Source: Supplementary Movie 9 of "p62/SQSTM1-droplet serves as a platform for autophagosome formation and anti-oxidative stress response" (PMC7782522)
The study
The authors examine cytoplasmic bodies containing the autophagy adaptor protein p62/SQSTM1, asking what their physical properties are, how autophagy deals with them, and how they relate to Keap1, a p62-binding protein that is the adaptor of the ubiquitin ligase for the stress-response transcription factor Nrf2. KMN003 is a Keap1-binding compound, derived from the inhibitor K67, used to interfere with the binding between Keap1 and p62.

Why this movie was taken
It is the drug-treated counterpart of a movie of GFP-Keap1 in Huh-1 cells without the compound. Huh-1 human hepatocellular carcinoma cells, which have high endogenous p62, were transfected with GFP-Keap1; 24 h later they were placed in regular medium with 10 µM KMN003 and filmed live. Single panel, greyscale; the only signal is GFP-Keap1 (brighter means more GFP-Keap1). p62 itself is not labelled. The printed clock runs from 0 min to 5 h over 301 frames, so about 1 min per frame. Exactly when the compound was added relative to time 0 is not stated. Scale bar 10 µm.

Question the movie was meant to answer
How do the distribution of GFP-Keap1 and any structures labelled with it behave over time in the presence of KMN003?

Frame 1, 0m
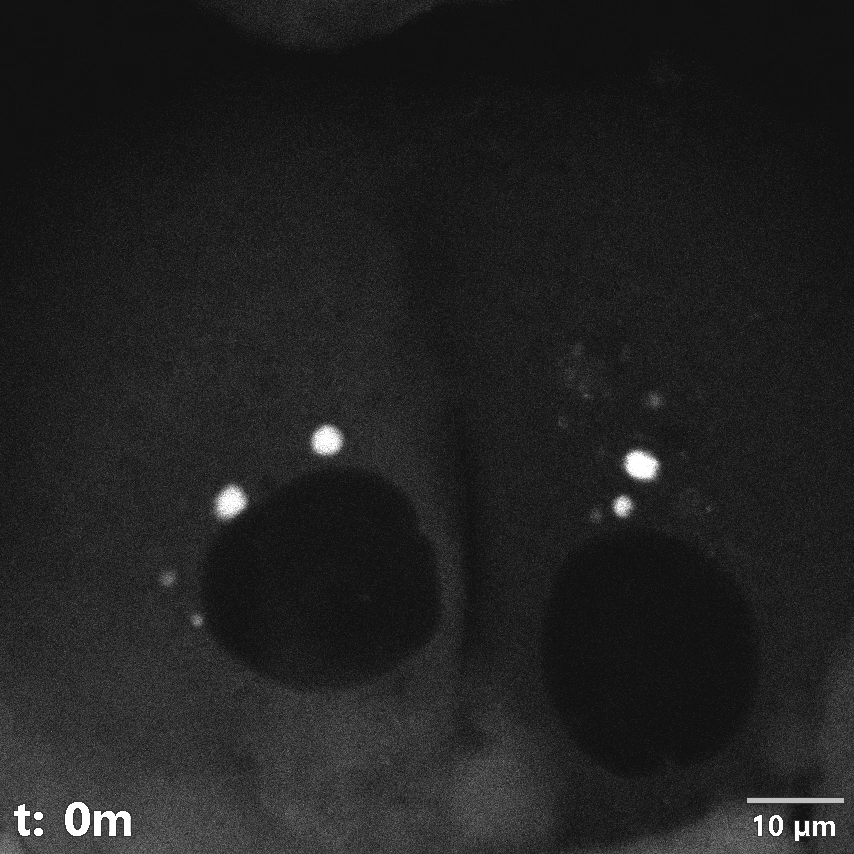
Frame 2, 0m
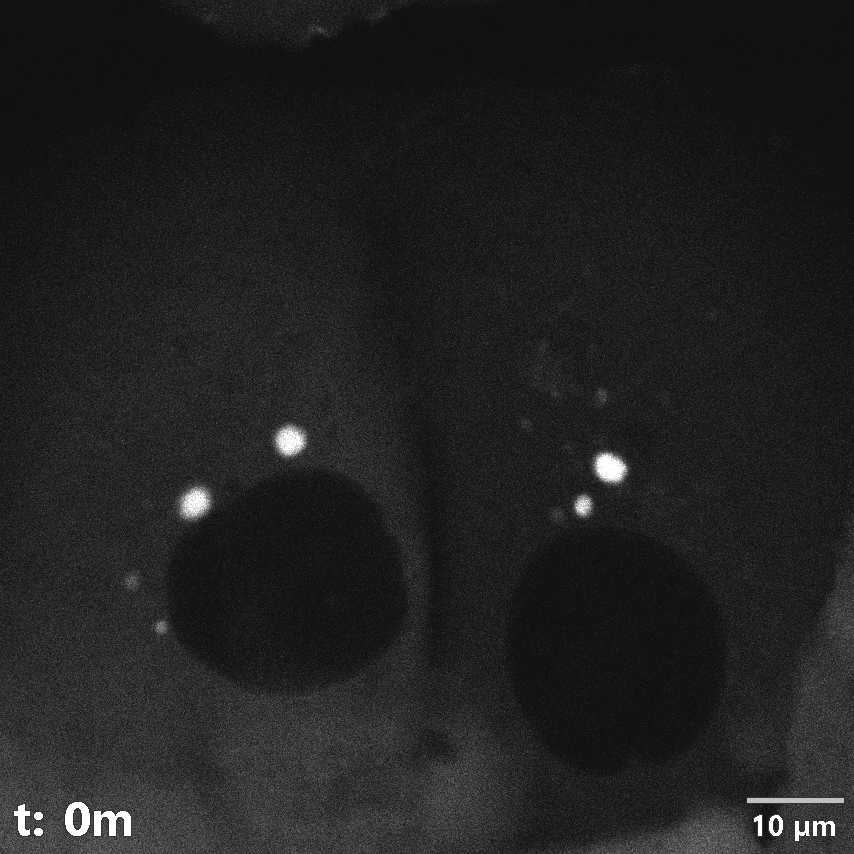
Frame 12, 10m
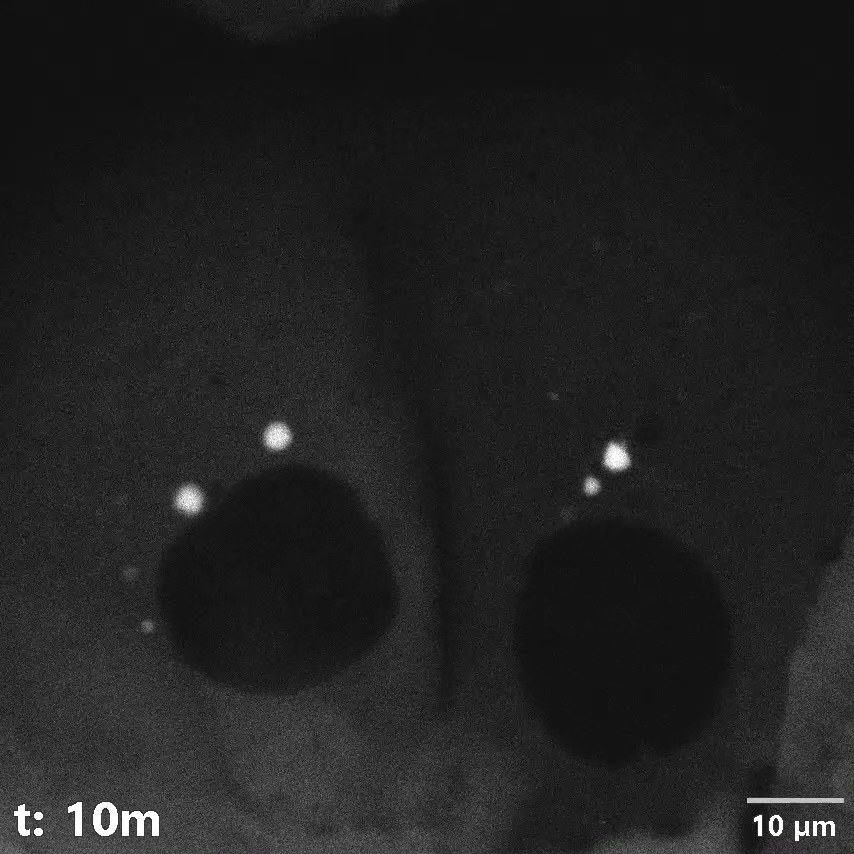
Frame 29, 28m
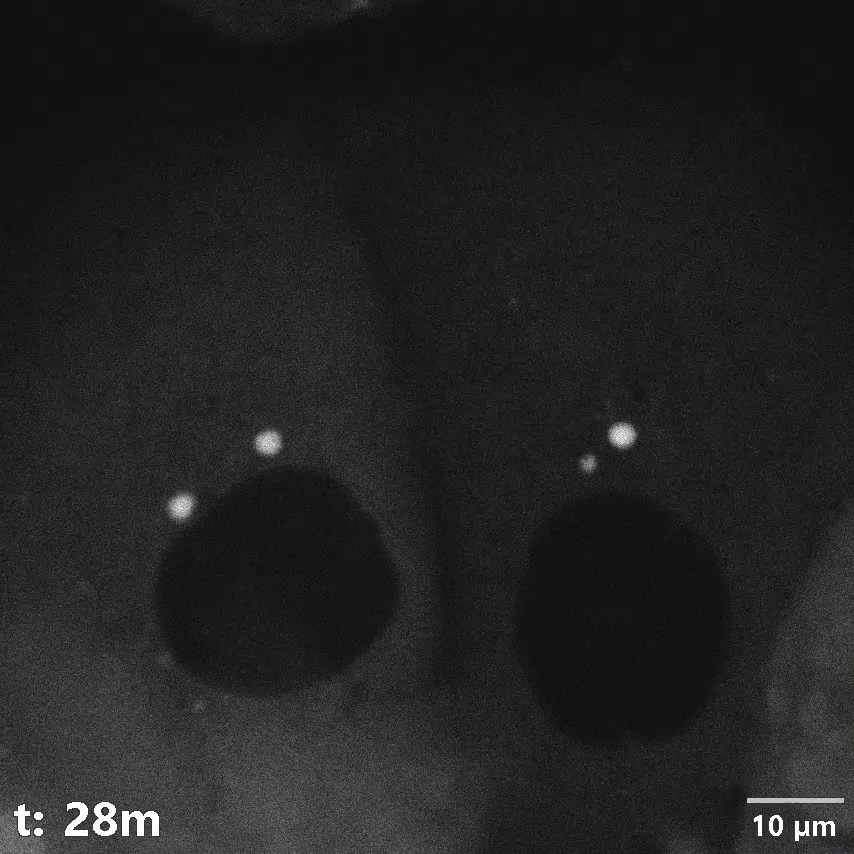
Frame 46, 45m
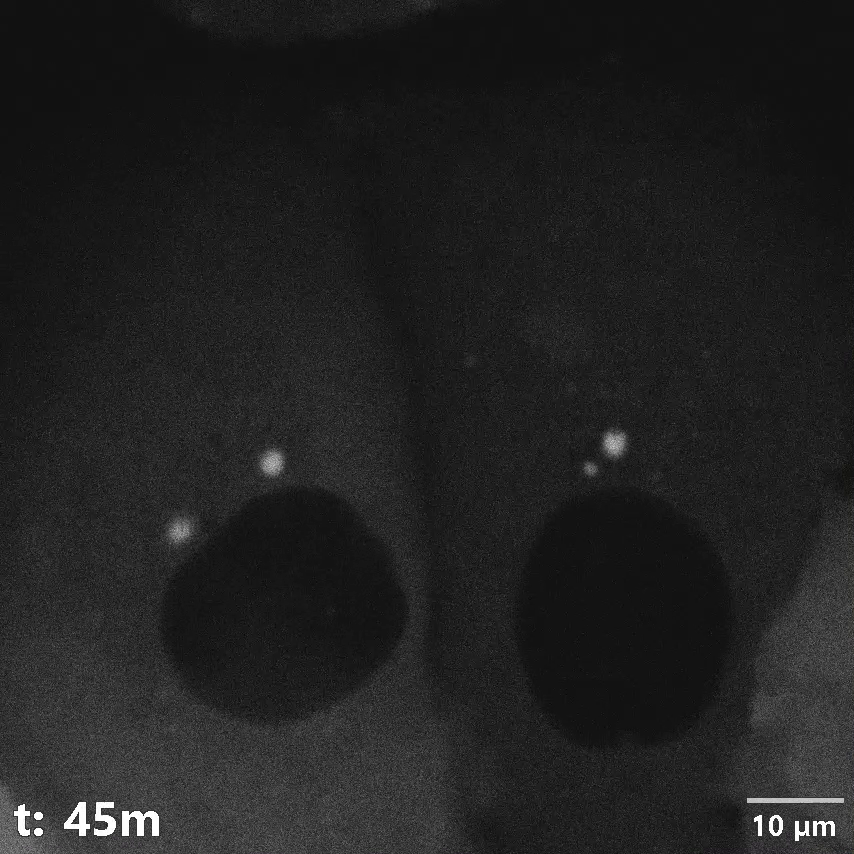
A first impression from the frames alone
Keap1 drains from bodies in place over hours, with no matching cytosolic loss and no replacement bodies. Frames: initially clipped bodies dim progressively in both cells while remaining discrete and rounded. The dimming starts by 10 min and leaves about twice the cytosolic level by 2 h 15 min in the left cell. Cytosolic GFP-Keap1 stays level and no bright new bodies form. Knowledge: KMN003 targets Keap1 binding to p62. Inference: weakened docking lets Keap1 escape a scaffold that may survive. The hour-scale loss looks slow for Keap1 that can redistribute inside a body within minutes (companion bleaching movie). Exit, drug entry or residual multivalent rebinding may therefore be limiting, rather than internal mobility.

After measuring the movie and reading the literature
Drug-treated Keap1 bodies fade and shrink over hours
In one movie of liver cancer cells given a drug that blocks Keap1 from binding p62, all three large Keap1 bodies in two cells lost half their Keap1 signal about every half hour and shrank as they faded; the paper already says such bodies disappear, and why these shrink is untested.

Keap1 gathers on p62 bodies by binding p62, and KMN003 occupies the same Keap1 pocket. The first reader saw three bodies fade in place, with level cytosol and no replacements, and inferred slow escape from a scaffold that may survive.

What cannot be tested comes first: p62 is unlabelled, drug-addition time is unknown, there is one drug movie, and neither washout nor matched-exposure vehicle exists. The cause is therefore inferred.

The fading is real in 3 of 3 large bodies, in 2 of 2 cells. They start clipped at the display ceiling, but their edges already retreat in the first minutes at an unclipped level. Signal then halves every 29-37 minutes. At 2 h 15 min centres are 1.6-2.1 times cytosol. Right-cell cytosol stays level.

Three corrections follow. First, 3 of 3 bodies shrink by roughly a fifth to a third in radius. A fade-only simulation from the same pixels does not reproduce this. Second, one faint round Keap1 structure gathers from 36-40 min, tightens, then fades; it may be new or coming into focus. Third, level cytosol cannot test release, because bodies hold only about 6% of in-plane cytosolic signal.

The control is helpful but imperfect. With drug, bodies passing a fixed cut go from 4 to 0 in an hour. In untreated Movie 7 they go from 7 to 5 in an hour and to 3 in six. Those followed there merged or split into bright daughters, and survivors stay at the ceiling, which could hide moderate fading.

The rate is less puzzling than proposed. Bleaching a spot inside a body mainly measures internal mixing. A later FLIP study in Huh1 cells found 58-72% of KEAP1 left in bodies after 30 minutes, or half-times near 38-63 minutes by my arithmetic. The values here are similar to, or somewhat faster than, the quicker of these. Blocked return plus ordinary exit fits, at about 60%.

Against that reading, simple emptying does not predict shrinkage. Scaffold survival is supported only by fixed-cell populations (Fig. 6e, Fig. 7a), so scaffold loss stays open. Bleaching is unlikely: unbleached dots in Fig. 6f lose about 12% in 20 minutes, several-fold slower. Focus drift is unlikely because the right nucleus keeps its area and edge sharpness, though that is a weak axial test.

The paper already states that Keap1 puncta disappear in this movie, that new ones are hardly seen, and that translocation is reversible. The half-life and shrinkage are small additions from three bodies.

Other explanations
1. The p62 scaffold itself shrinks (dissolution or autophagy) and takes Keap1 along: 22% as main cause, perhaps 40% as contributor. For: shrinkage in 3 of 3 beyond a fade-only null. Against: p62 dots present after 24 h drug (Fig. 6e), possibly other bodies; untreated large bodies lose size by splitting into bright daughters. Not testable without p62 label.
2. Slow drug entry or partial occupancy sets the rate: 10%. For: carboxylate compound, addition time unknown. Against: loss without visible lag, near-exponential.
3. Photobleaching: 4%. For: Fig. 6f unbleached dots lose about 12% in 20 min under FRAP imaging, and a slowly exchanging body can bleach more than cytosol. Against: that rate is several-fold slower than here; right cytosol level; Movie 7 bodies at ceiling. Equal exposure undocumented.
4. Focus drift: 4%. It would give fading with shrinkage. Against: right nucleus area 41k to 45k px; its edge stays 7.4-9.3 px wide to frame 200, while the same test widens to 12-12.5 px when frames are blurred. The nuclear edge is a weak test of axial position for bodies 1-2 um across. For: left nucleus haze from about 60 min; a faint body sharpens in the right cell.
5. Clipping as cause of apparent dimming or shrinkage: rejected, both continue in unclipped frames.

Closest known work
PMC7782522 (source, opened): same movie and same qualitative conclusion; no kinetics or size.
PMC10350833 (EMBO J 2023, passages opened): nearest mechanistic result. Same: KEAP1 leaves p62 bodies in Huh1 cells over tens of minutes, faster when the p62-KEAP1 bond is weaker; centre-bleach recovery 3.3 vs 8.5 min. Differs: p62 mutants and photobleaching in place of a drug; no body shrinkage in passages read.
PMC12238652 (EMBO Rep 2025, passages opened): genetic weakening or blocking of p62-KEAP1 binding reduces KEAP1 retention in liver; no drug kinetics in passages read.
PMC8211317 (listing only, not opened): theory of ligand control of condensates.
Searches for KMN003/K67 listed no loss-curve or washout study. Left as new: a half-life of 29-37 min under drug and shrinkage, in 3 bodies.

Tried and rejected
Hollowing or ring during loss: profiles only narrow. Cytosolic rise as release test: bodies too small a share. Size dependence of rate: suggestive, not established. Left-nucleus area as focus check: haze breaks it. First nuclear-edge focus test returned no values; redone with rays and a blur check. Movie 7 tracks A, C, D, E: tracker jumped or bodies split; B only used, and B itself narrows to 8.0 px and moves far at the very end. Frame 2 values lost in a field shift. Movie 8 whole-body recovery (2.28M to 2.92M): may include shape or focus change; not used as a rate.

